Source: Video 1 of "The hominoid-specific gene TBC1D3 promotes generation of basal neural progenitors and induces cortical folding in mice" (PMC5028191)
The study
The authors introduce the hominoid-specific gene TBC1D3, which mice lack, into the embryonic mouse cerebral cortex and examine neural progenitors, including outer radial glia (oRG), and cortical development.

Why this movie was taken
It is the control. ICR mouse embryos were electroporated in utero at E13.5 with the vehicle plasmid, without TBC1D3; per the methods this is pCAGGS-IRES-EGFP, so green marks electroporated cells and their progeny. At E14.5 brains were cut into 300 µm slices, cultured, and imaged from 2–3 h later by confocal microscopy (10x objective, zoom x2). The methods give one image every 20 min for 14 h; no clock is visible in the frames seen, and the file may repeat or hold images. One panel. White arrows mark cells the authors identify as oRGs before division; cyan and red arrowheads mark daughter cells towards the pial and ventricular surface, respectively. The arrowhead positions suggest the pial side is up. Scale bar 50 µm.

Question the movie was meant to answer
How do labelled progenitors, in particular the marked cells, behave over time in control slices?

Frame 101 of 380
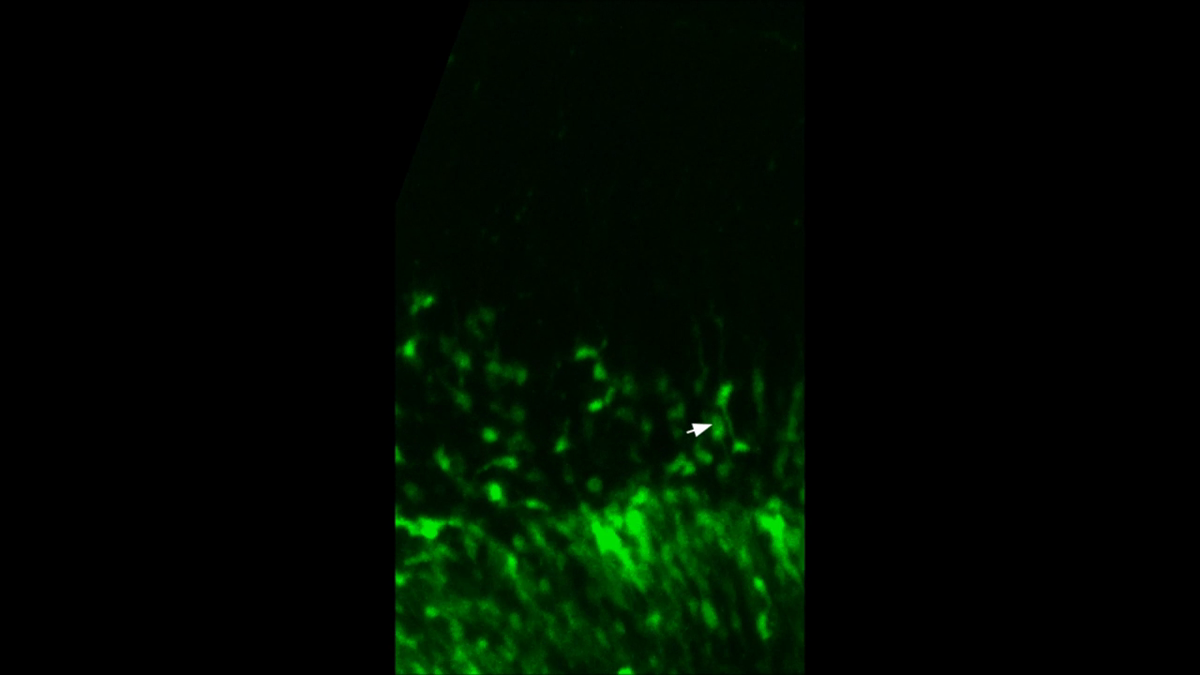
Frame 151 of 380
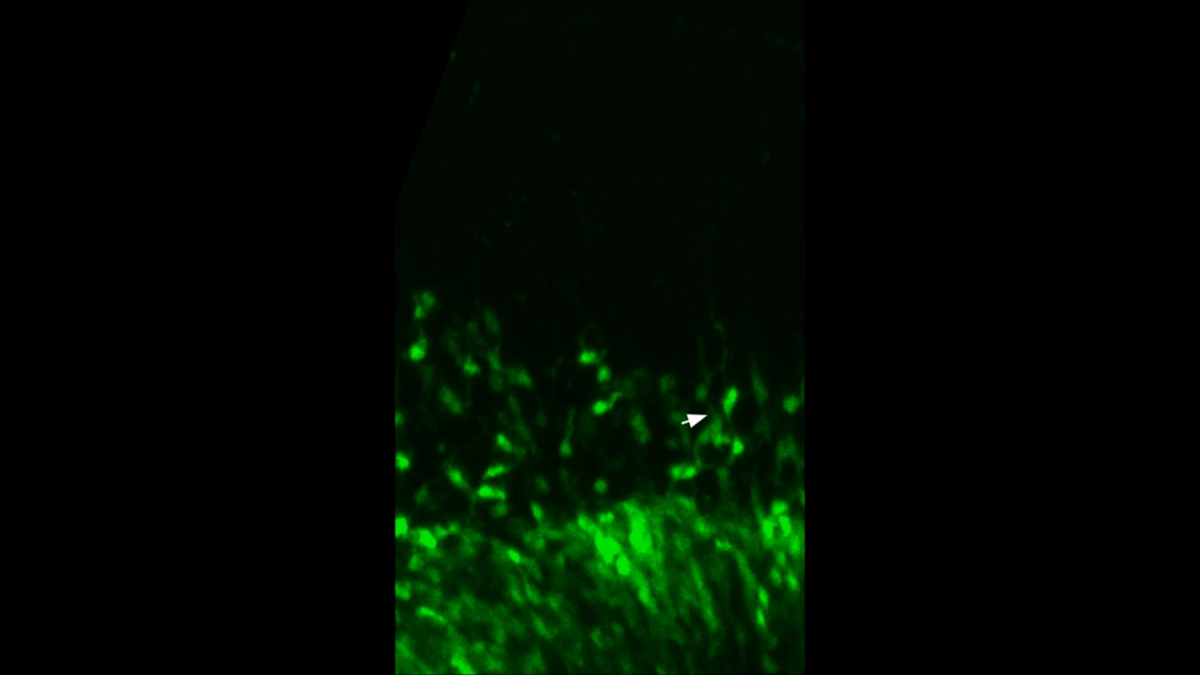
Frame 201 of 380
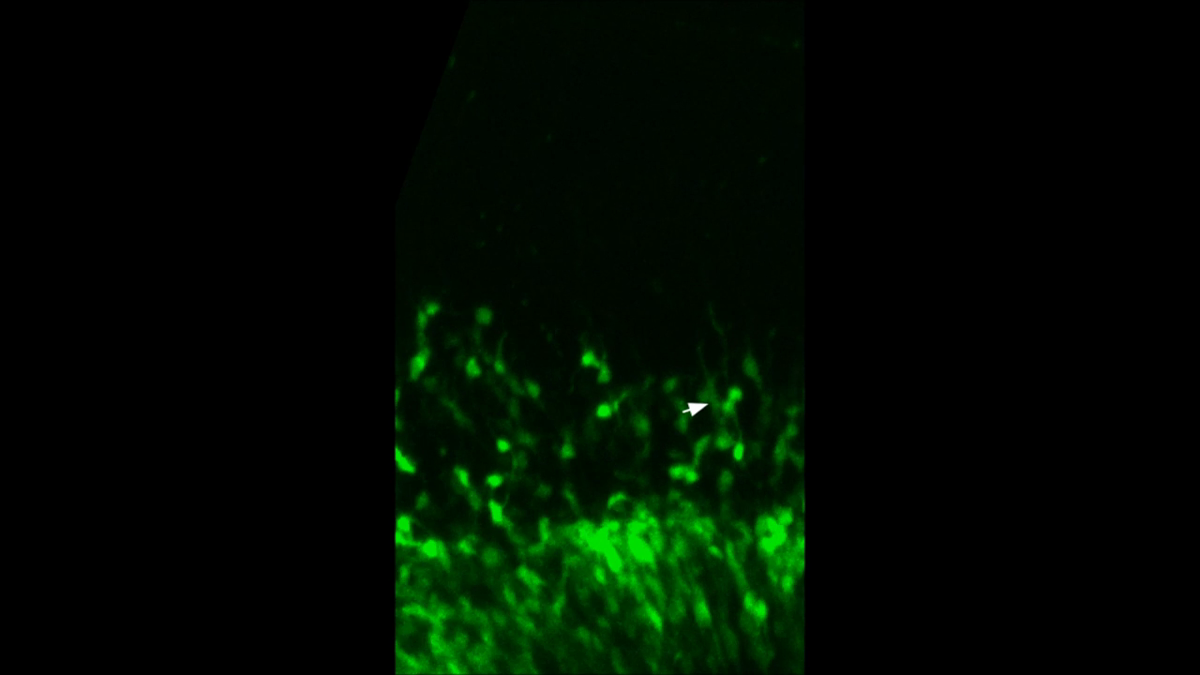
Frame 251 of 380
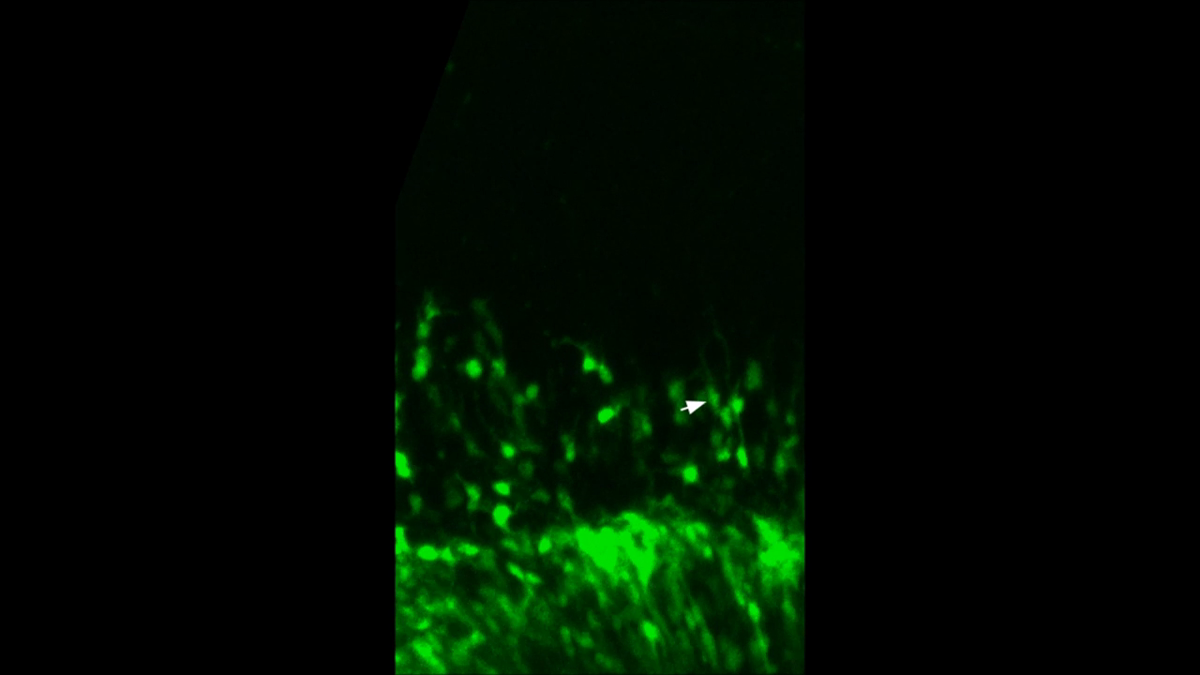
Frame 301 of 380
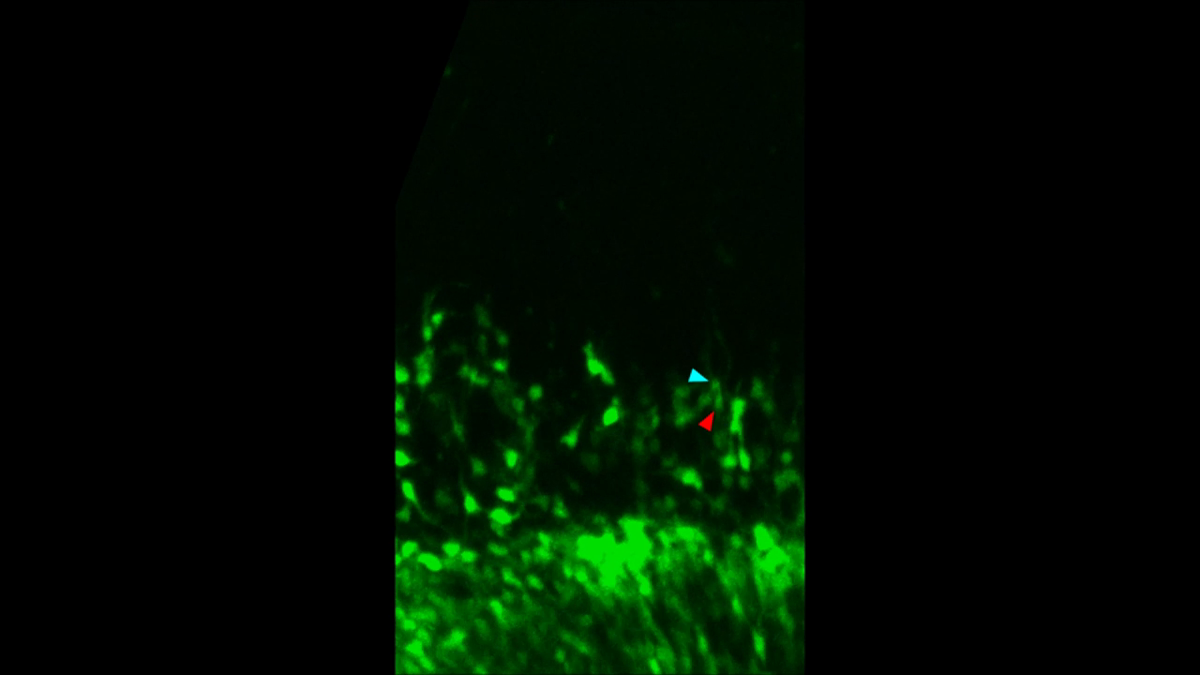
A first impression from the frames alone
The cell that divides may not be the cell first marked: the earlier soma may survive as a separate teardrop cell. Seen: the oval soma under the arrow around frames 75-117 becomes triangular by 151. A compact body remains close to that site at 201-213 and is plausibly the small soma beside the bright teardrop cell at 251-319. Meanwhile the arrow passes to a slender dim soma further pialward from about frame 213, and this is the one later shown as dividing. Inference: some of the apparent pialward advance before division may be a change of cell and not translocation. The movie would then hold two stories, a progenitor that stays put and becomes teardrop-shaped, and a fibre-bearing neighbour that divides. The images cannot prove either track because the bodies overlap.

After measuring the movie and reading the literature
The marked cell may be two overlapping cells
In this control movie of mouse brain, the rounded cell under the arrow in mid-movie stays behind and sinks slowly while the arrow moves up to a thinner cell later shown dividing, so this flat movie cannot show that one cell did both, and where the thinner cell came from stays unknown.

The first reader suspected that the rounded cell under the arrow in mid-movie is not the slender cell later shown dividing. In this one marked cell (1 of 1), the pixels support that; they do not settle where the dividing cell came from. No z-stack was available, and automatic backtracking of the dividing cell failed in 54 of 72 settings.

The movie contains 38 real images, about 20 minutes apart. The rounded soma can be followed by hand throughout, in steps of at most 9.5 px. Automatic linking agrees over the critical stretch: from t9 to t25, 62 of 72 settings bring it to the small body beside the teardrop cell, and none to the dividing cell. Over t0-t9 the linking is weaker (48 of 72). The soma sinks ventricularward, about 29 µm after drift correction, while the arrow climbs pialward. It keeps its brightness. The teardrop is another cell, present from the first image, so the finding's title is wrong there and its text right.

In Video 2, the two arrowed cells I measured leave their old site and fill a new one. The other marked cells there were not measured.

For the slender cell two origins remain. Signal builds from the upper end of the rounded soma towards the new site over about four images, as if a thin cell lying over the soma moved up. But no automatic track joins it to that soma, whereas 18 of 72 join it to a dim oval neighbour with a pial fibre above it. A body seen later at the neighbour's place argues that the neighbour stayed, though the arrow hides the gap. I put the overlap version at 45% and the neighbour at 30%. An unmarked division is less likely.

The consequence is modest. What is unsafe is reading the whole arrow path as one cell. Its largest step, about 13 µm at t6-t7, is where it arrives on the rounded soma, and I found no unique object rising to that point. The late move, about 20 µm in 80 minutes, may still be mitotic somal translocation (described) if the overlap version holds.

The parts of the paper read do not discuss this, and Figure 3 and its two supplements do not show this cell. The paper's count of dividing cells in Figure 3G comes from nuclear-label imaging, so it does not rest on this movie. Loss of identity when one-colour cells cross is already described. This is an annotation and projection ambiguity, not new biology.

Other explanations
1. D is the neighbour B. For: small-step chain 702,398; 706,394; 712,386, 18 of 72 automatic links in each direction, fibre. Against: maxima at B's place t19-t24, but beside the arrow overlay and so weak evidence; unobscured body at (704,400) t30-t32, whose continuity with B is inferred as the arrow covers the gap. About 30%.
2. A divides unmarked at about t13-t17, one daughter staying, the other becoming D. For: A looks two-part from t13. Against: no clear rounding; no automatic link from A to D. About 12%.
3. One cell translocates and the remaining body is residue, a process or a newly arrived cell. For: the authors had the original data. Against: the remaining body keeps a soma's brightness and a continuous path, 62 of 72 tracks; Video 2 cells leave none (2 of 2). About 10%.
4. Drift, bleaching, repeated frames. Drift is opposite to the arrow's motion, field brightness rises, and repeats are ten-frame holds: excluded. Local saturation and the arrow overlays do limit shape measurements.

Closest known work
PMC2954993 (opened, passages read), nearest: in one-colour chick neural crest movies identity becomes ambiguous when trajectories cross (four cells give 24 assignments), and spectral labels improve it. Same general problem; different tissue. Left as new: only that one annotated cell in this movie is an instance.
PMC6592889 (opened, passages): mouse slice imaging with very sporadic labelling for clear images; all 63 control aRG-like cells divided apically. Does not discuss identity swaps.
PMC11098750 (opened, passages): live/fixed mapping of human bRG divisions; no swap in passages read.
PMC6710321 (opened, passages): review describing MST as rapid somal movement along the basal fibre before cytokinesis; nothing on this ambiguity.

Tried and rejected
Measurements against my preferred origin of D: backtracking never reached A (0 of 72) and reached B in 18; forward tracking of B reached D in 18 of 72, stayed near (704,392) in 12, went to (696,392) in 6, was otherwise lost in the outcomes listed. I therefore lowered that origin from 60% to 45%. Tracing the arrowed object back through t0-t6 failed; a dim body there stays near (724,470) instead of rising. A body at (715,431) at t22 may be an early partner of D or a cell arriving from (700,445), which vanishes at that step; left open. Area and roundness of D at t23, t24 and t26 are contaminated by the arrow and were dropped. Deconvolution was used only for shape because of arrow edge effects.

